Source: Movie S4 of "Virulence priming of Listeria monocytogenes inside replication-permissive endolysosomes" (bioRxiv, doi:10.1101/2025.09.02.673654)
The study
The authors infect human epithelial cell lines with the bacterium Listeria monocytogenes, which can live free in the host cytosol or enclosed in membrane compartments (vacuoles). They study one type of vacuole, called eSLAP, previously described in colon-derived LoVo and Caco-2 cells.

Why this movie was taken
It is part of a survey of other human cell lines. Here the host cells are MCF-7 (breast adenocarcinoma), infected with wild-type Listeria at about 10 bacteria per cell. Bacteria constitutively express mCherry (orange); actin is magenta (live far-red actin dye). No vacuole membrane marker is shown. Gentamicin in the medium acts against bacteria outside cells. Single panel, live spinning disk confocal, 60x objective, maximum projection of z-planes 0.7 µm apart. The printed clock is time post-infection, from 02h20m to 06h46m; 39 frames, about 7 min apart on average. Scale bar 10 µm.

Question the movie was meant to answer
In this cell line, what happens over several hours to the number, grouping and position of the intracellular bacteria, and to the actin around them?

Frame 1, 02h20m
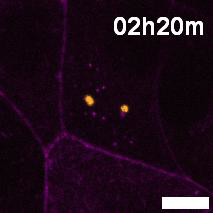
An MCF-7 epithelial sheet is hosting a small, early infection: two compact mCherry-positive Listeria bodies, about 7.5 µm apart, lie well inside the actin-lined borders of what looks like one cell. Each is about 2 to 3 µm long but also nearly 2 µm broad, whereas a single Listeria rod is only about 0.5 µm thick, so each is probably a tight cluster of several bacteria packed side by side. The projection cannot prove they are inside, but gentamicin makes long-term survival outside unlikely.

In other epithelia, Listeria enters by receptor-driven uptake, then uses the pore-forming toxin listeriolysin O and phospholipases to break its vacuole. Once in the cytosol, its surface protein ActA recruits Arp2/3, which builds an actin cloud and then a comet tail that pushes the bacterium through the cell and into neighbours. Bacteria that stay enclosed cannot reach host actin, so they should multiply as a compact, actin-free group, as in the eSLAPs of LoVo cells (PMC7580998). With no membrane marker, grouping, movement and actin are the only clues to which route these bacteria take.

At 2h20m, neither cluster has a clear actin shell or tail. Host actin is concentrated in the cortex at cell-cell contacts, with scattered cytoplasmic puncta. One faint patch touches the smaller cluster; it could be early recruitment or a passing actin-coated vesicle. Tight packing favours enclosure, although bacteria that are free but not yet coated remain possible.

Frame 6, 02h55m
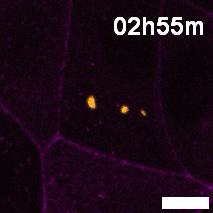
One Listeria probably left the smaller cluster. A thin, dim rod about 1.5 µm long appears against that body at 2h48m, and by 2h55m it lies about 4 µm away, turned and nearer the cell border, while the parent body stays put. The larger cluster stays compact while its projected area grows by roughly a fifth in 35 min, as expected of bacteria dividing while held together.

The rod may have escaped a vacuole into the cytosol, but it has no visible actin shell or tail. Its net displacement, about 2.5 µm in 7 min, is far below typical comet-tail speeds, though brief bursts could be missed. Vacuole fission, or a bacterium arriving from elsewhere, remains possible.

The actin patch beside the smaller cluster strengthened at 2h27m, when it outshone the cell contacts, separated by 2h34m and then vanished, so it was a transient structure, not lasting recruitment. The clusters remain actin-free, as enclosed bacteria would.

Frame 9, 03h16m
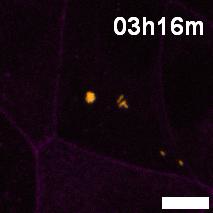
The smaller Listeria cluster has come apart, probably because its vacuole ruptured and released the bacteria into the cytosol. It is still compact at 3h02m, but by 3h09m it has opened into at least three distinct rods, and at 3h16m these have turned relative to one another while staying within about 3 µm. Loosening of an enlarging vacuole could look similar. The neighbouring larger cluster stays compact and becomes broader and rounder, as expected of bacteria multiplying while confined, so two clusters in one host cell are now at different stages.

The rod that left earlier shifts only about 2 µm by 3h02m, then appears about 13 µm away at the cell border by 3h09m, if it is the same bacterium. By 3h16m there are two short bodies there, 4 to 5 µm apart, probably daughters of a division. That jump suggests active transport, possibly ActA-driven, but no tail is visible, and the weak, fading actin signal could hide a thin one.

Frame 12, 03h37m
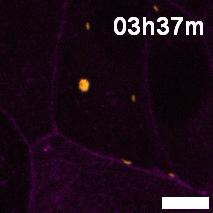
The smaller cluster's Listeria are now scattered, which strengthens the case for escape into the cytosol over simple loosening of a vacuole. At 3h23m and 3h30m several rods are constricted or bent in the middle, so they are probably dividing as they separate. By 3h37m only one rod remains near the old site, while others lie more than 10 µm away. Two overlap the cortical actin at the lower cell contact, but the projection cannot show whether either is crossing into the neighbour. The rods near the large cluster at 3h23m could have come from either cluster.

Such rapid redistribution favours ActA-driven movement, although 7 min sampling makes individual tracks uncertain. A faint actin haze near the old site at 3h37m might be tail remnant, but no rod has a convincing tail.

The large cluster stays compact and bare of actin but keeps growing: its projected area is now about 40 to 55% larger than at 2h20m. If it thickens equally, its bacteria double roughly every 80 to 100 min, close to the 102 min measured inside the eSLAPs of LoVo cells (PMC7580998). It therefore behaves as a vacuole that supports growth rather than one that merely traps. Fewer rods at 3h37m probably reflects exit from the imaged volume, not death.

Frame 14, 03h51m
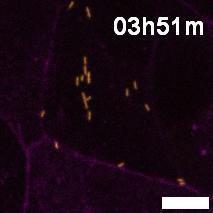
The larger Listeria cluster has now broken open too, probably because its vacuole ruptured and freed the bacteria into the cytosol. It is still a tight ball about 2.5 to 3 µm across at 3h37m. By 3h44m it has splayed into roughly ten rods over about 7 µm, and by 3h51m these form two loose groups spanning about 14 µm. The opening was abrupt, and so many rods appeared at once that they must have multiplied while tightly packed. Both clusters thus meet the same fate, about 35 min apart, so rupture is timed vacuole by vacuole rather than set by the host cell as a whole.

Rods in both groups lie mostly along the cell's long axis, perhaps channelled by the nucleus or cytoskeleton. None has a clear actin shell or tail, so early spreading may owe more to released crowding and growth than to ActA. The three rods on the opposite side barely move between 3h44m and 3h51m, while several others sit at the cortex, where border actin could mask a thin coat.

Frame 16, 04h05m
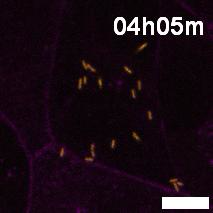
The freed Listeria are now spreading through the host cytosol as mostly single rods, so the remains of the second cluster are dissolving. By 3h58m its lower group has largely dispersed, leaving one rod nearby, while the upper group holds together until it loosens and reorients by 4h05m. The visible count stays at roughly 17 to 19, with two rods no longer seen at the cell's far end, so this phase is mainly redistribution. Some short paired rods are probably recently divided.

Rods now surround an empty zone about 15 µm across, probably the nucleus steering bacteria through the surrounding cytoplasm. Movement is uneven: some rods shift only 1 to 2 µm, whereas others turn up several µm from any earlier position. Such jumps fit intermittent ActA-driven motility, but no comet tail is visible, and the lone actin punctum touches no rod.

At the lower cell contact, a pair has become three or four crossed rods through arrival, division or both; nothing shows crossing into the neighbour.

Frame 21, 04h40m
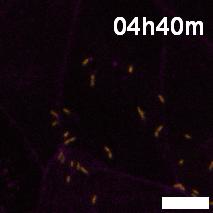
Listeria have probably begun spreading from cell to cell. At the lower contact, rods first lie just beyond the cortical actin at 4h12m, and some remain on that side in every later frame; by 4h40m one is about 7 µm beyond it. Others lie past the nearer side border, beyond the lower corner, from 4h19m, and by 4h40m two lie just outside the opposite side border. Sloping or overlapping cells could still mimic crossing in this projection, and no membrane protrusion or double-membrane vacuole is resolved.

The visible bacteria rise from about 17 to 19 to roughly 22 to 27, and several rods are constricted or bent in the middle, so division probably now adds to redistribution. The upper cytoplasm thins out while the periphery fills, and the presumed nucleus stays free of bacteria. Some rods hold position for 14 min before jumping several µm, which fits intermittent ActA-driven motility.

Small actin spots touch a few rods, including one near a pole at 4h40m, but they do not persist and no comet tail is visible. Thin tails may escape this dim actin signal.

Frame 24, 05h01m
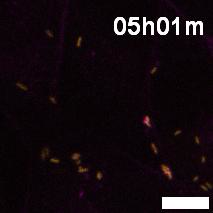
Host actin now gathers beside some Listeria more strongly than at any time since the clusters opened, probably through ActA and Arp2/3 on cytosolic bacteria. At 4h54m three rods line up in single file along the side border, and the leading ones carry extra actin signal. By 5h01m one rod there has a bright actin patch against it, and a tight group of about three or four rods near the lower corner is streaked with actin. Both patches far outshine the adjacent cortex, which argues against simple border overlap. They form clouds or short caps, not resolved comet tails. Cortical actin drawn into protrusions toward the neighbour is another possibility.

Rods now lie up to 6 or 7 µm beyond the opposite side border, strengthening the case for spread. The original cell's centre is nearly empty of bacteria, while the count stays at roughly 22 to 26, so redistribution and exits from the field offset any division. Actin has dimmed at every contact since the start, most of all at the lower one, through dye loss or focus drift as well as any remodelling. Crossing there is therefore harder to judge, and weak coats or tails elsewhere could now be missed.

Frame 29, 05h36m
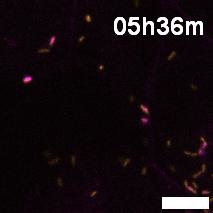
A subset of Listeria now holds strong, lasting actin coats, probably through ActA and Arp2/3, yet these are not the bacteria that travel. The coated body at the side border moves only about 2.5 µm in 35 min; by 5h29m a second actin-rich body sits about 2.5 µm from it, perhaps a separating daughter. Dense caps or clouds without a polarised tail would give little net thrust; bacteria held in membrane protrusions would look similar.

Beyond the opposite border, a rod bears a short actin streak at 5h15m, and bright actin covers a bacterium there from 5h22m. A nearby rod is coated by 5h36m, suggesting recruitment also occurs in the probable neighbour. The lower group disperses by 5h22m, losing most of its actin.

Uncoated rods keep relocating. At 5h08m a broken mCherry string about 6 µm long probably records one fast bacterium caught at successive focal planes. The count holds near 25 to 28, with exits probably masking growth.

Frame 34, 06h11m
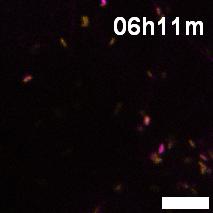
Some Listeria are gathering again near the lower contact and corner instead of spreading further. Loose, chained rods there contract by 5h57m into a tangled group about 4 µm across, interlaced with actin, which loosens by 6h11m. Nearby, a tighter knot about 2 µm wide forms by 5h57m and persists beside an actin-rich body. Division in place, plus actin that crowds bacteria without propelling them, probably explains this; trapping in a membrane compartment is possible but untestable without a marker.

The strongest coat beyond the opposite border weakens while its bacterium stays almost still, and its coated neighbour fades. New coated bodies appear elsewhere, so recruitment is reversible and shifts between bacteria. A stationary, actin-free body at the upper end broadens, probably by dividing side by side or in confinement.

Uncoated rods still relocate several µm without visible tails. Rods fade across the lower cytoplasm, probably through focus drift or departure, so the lower count, roughly 20, does not show killing.

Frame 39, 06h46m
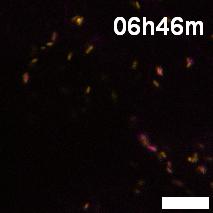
Some Listeria now move fast along curved paths, probably driven by ActA, while others stay nearly still. In the upper cytoplasm, mCherry forms a rosette about 3 µm wide at 6h18m, a bent string more than 5 µm long at 6h25m, and a broken loop about 7 to 8 µm across at 6h32m. The rosette and string are gone by the next frame, so each is probably one or a few bacteria caught at successive focal planes; a bursting cluster would leave separate rods behind. The loop is less clear, because three rods lie near its edge at 6h39m, so it may hold several moving bacteria. No comet tail is resolved, and bacteria drifting loose above the cells could also leave such traces.

The compact, actin-free upper body drifts only about 2 µm while gaining roughly a quarter in mCherry, as confined or non-motile dividing bacteria would. The lower knot gains actin, strongest at one end from 6h25m, which argues against its being fully enclosed. By 6h46m it lies in a file about 12 µm long of coated and bare bacteria, perhaps following a cell contact. The long-coated bacterium beyond the opposite border stays put, but the one at the side border shifts about 3 µm between 6h18m and 6h25m and is no longer seen there by 6h39m, so a coat does not always mean immobility.

Visible bacteria rise again, from roughly 20 to nearly 30 by 6h39m, through division, return to focus or repeated images.

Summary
Listeria in these MCF-7 cells appear to multiply first in compact, actin-free clusters, probably inside vacuoles, and then disperse in the cytosol. At 2h20m, two small clusters lie within one cell. The smaller shed a rod by 2h55m and came apart at 3h09m to 3h16m. The larger grew while packed until 3h37m, with an estimated doubling time of 80 to 100 min, then opened into roughly ten rods by 3h44m. This matches the eSLAPs of LoVo cells, where bacteria double about every 102 min before a late escape (PMC7580998). Vacuole rupture is the likely cause of the opening, but no membrane is marked. Listeriolysin O and phospholipases break entry vacuoles in other cells, whereas listeriolysin O levels had little influence on when eSLAPs released bacteria (PMC7580998).

By 4h05m, about 17 to 19 mostly single rods surround a presumed nucleus. From 4h12m, some lie beyond the original cell's borders, which suggests cell-to-cell spread. Strong actin coats appear from 4h54m on a minority of bacteria, probably through ActA and Arp2/3. These coated bacteria mostly move little, while uncoated rods relocate by several µm. By 6h46m, scattered rods, small regrouped knots and a file of coated and bare bacteria coexist.

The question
The movie answers it partly. Visible bacteria change from two compact clusters (2h20m) to roughly 17 to 19 rods (4h05m) and 25 to 28 (5h36m), dip to about 20 (6h11m) and recover to nearly 30 (6h39m). The rise mixes division with the release of bacteria that could not be counted in clusters, and the dip probably reflects focus or exit. Grouping and position are clearest: compact clusters open by 3h09m and 3h44m, then rods scatter to the periphery and probably into neighbours, with limited regrouping from 5h57m. Actin is absent around the clusters, apart from a transient patch at 2h27m, and becomes strong on some bacteria from 4h54m, even though the actin signal dims overall. The movie cannot establish enclosure, vacuole identity, true crossing or comet-tail motility, and it follows one small field.

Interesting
1. Strong actin coats appear about 70 to 105 min after the clusters open. In the same study's LoVo movie of escape from eSLAPs (Movie S14), actin rises on many bacteria within about 5 min of their first contact with the cytosol. The MCF-7 delay may therefore reflect the host's actin machinery, or weak early coats lost in a dim, fading label, more than slow production of ActA. I am confident that strong coats come late, but not that recruitment does. The cytosol-contact and actin labels of Movie S14, used in MCF-7 cells, would test this.

2. Actin-rich bacteria mostly stay nearly still while bare-looking rods travel. Symmetric coats, or trapping in protrusions, could prevent net thrust, and moving bacteria may have tails too thin or brief to see. In cell extracts, bacteria with more polarised ActA do move faster (PMC2699634). I am moderately confident of the pattern, not its cause. Imaging at second-scale intervals with a membrane marker, wild type against ΔactA, would separate these.

3. A compact, actin-free body persists in the upper cytoplasm while neighbouring rods disperse. It starts as what looks like a single rod at about 5h22m, and its mCherry roughly doubles between 5h29m and 6h46m, a rate like that of the earlier clusters. It could be a new vacuole, perhaps formed after spread, or simply non-motile dividing bacteria. My confidence in growth is fair, and in enclosure low. LAMP1 or other vacuole markers, followed by electron microscopy of the same cell, would test it.

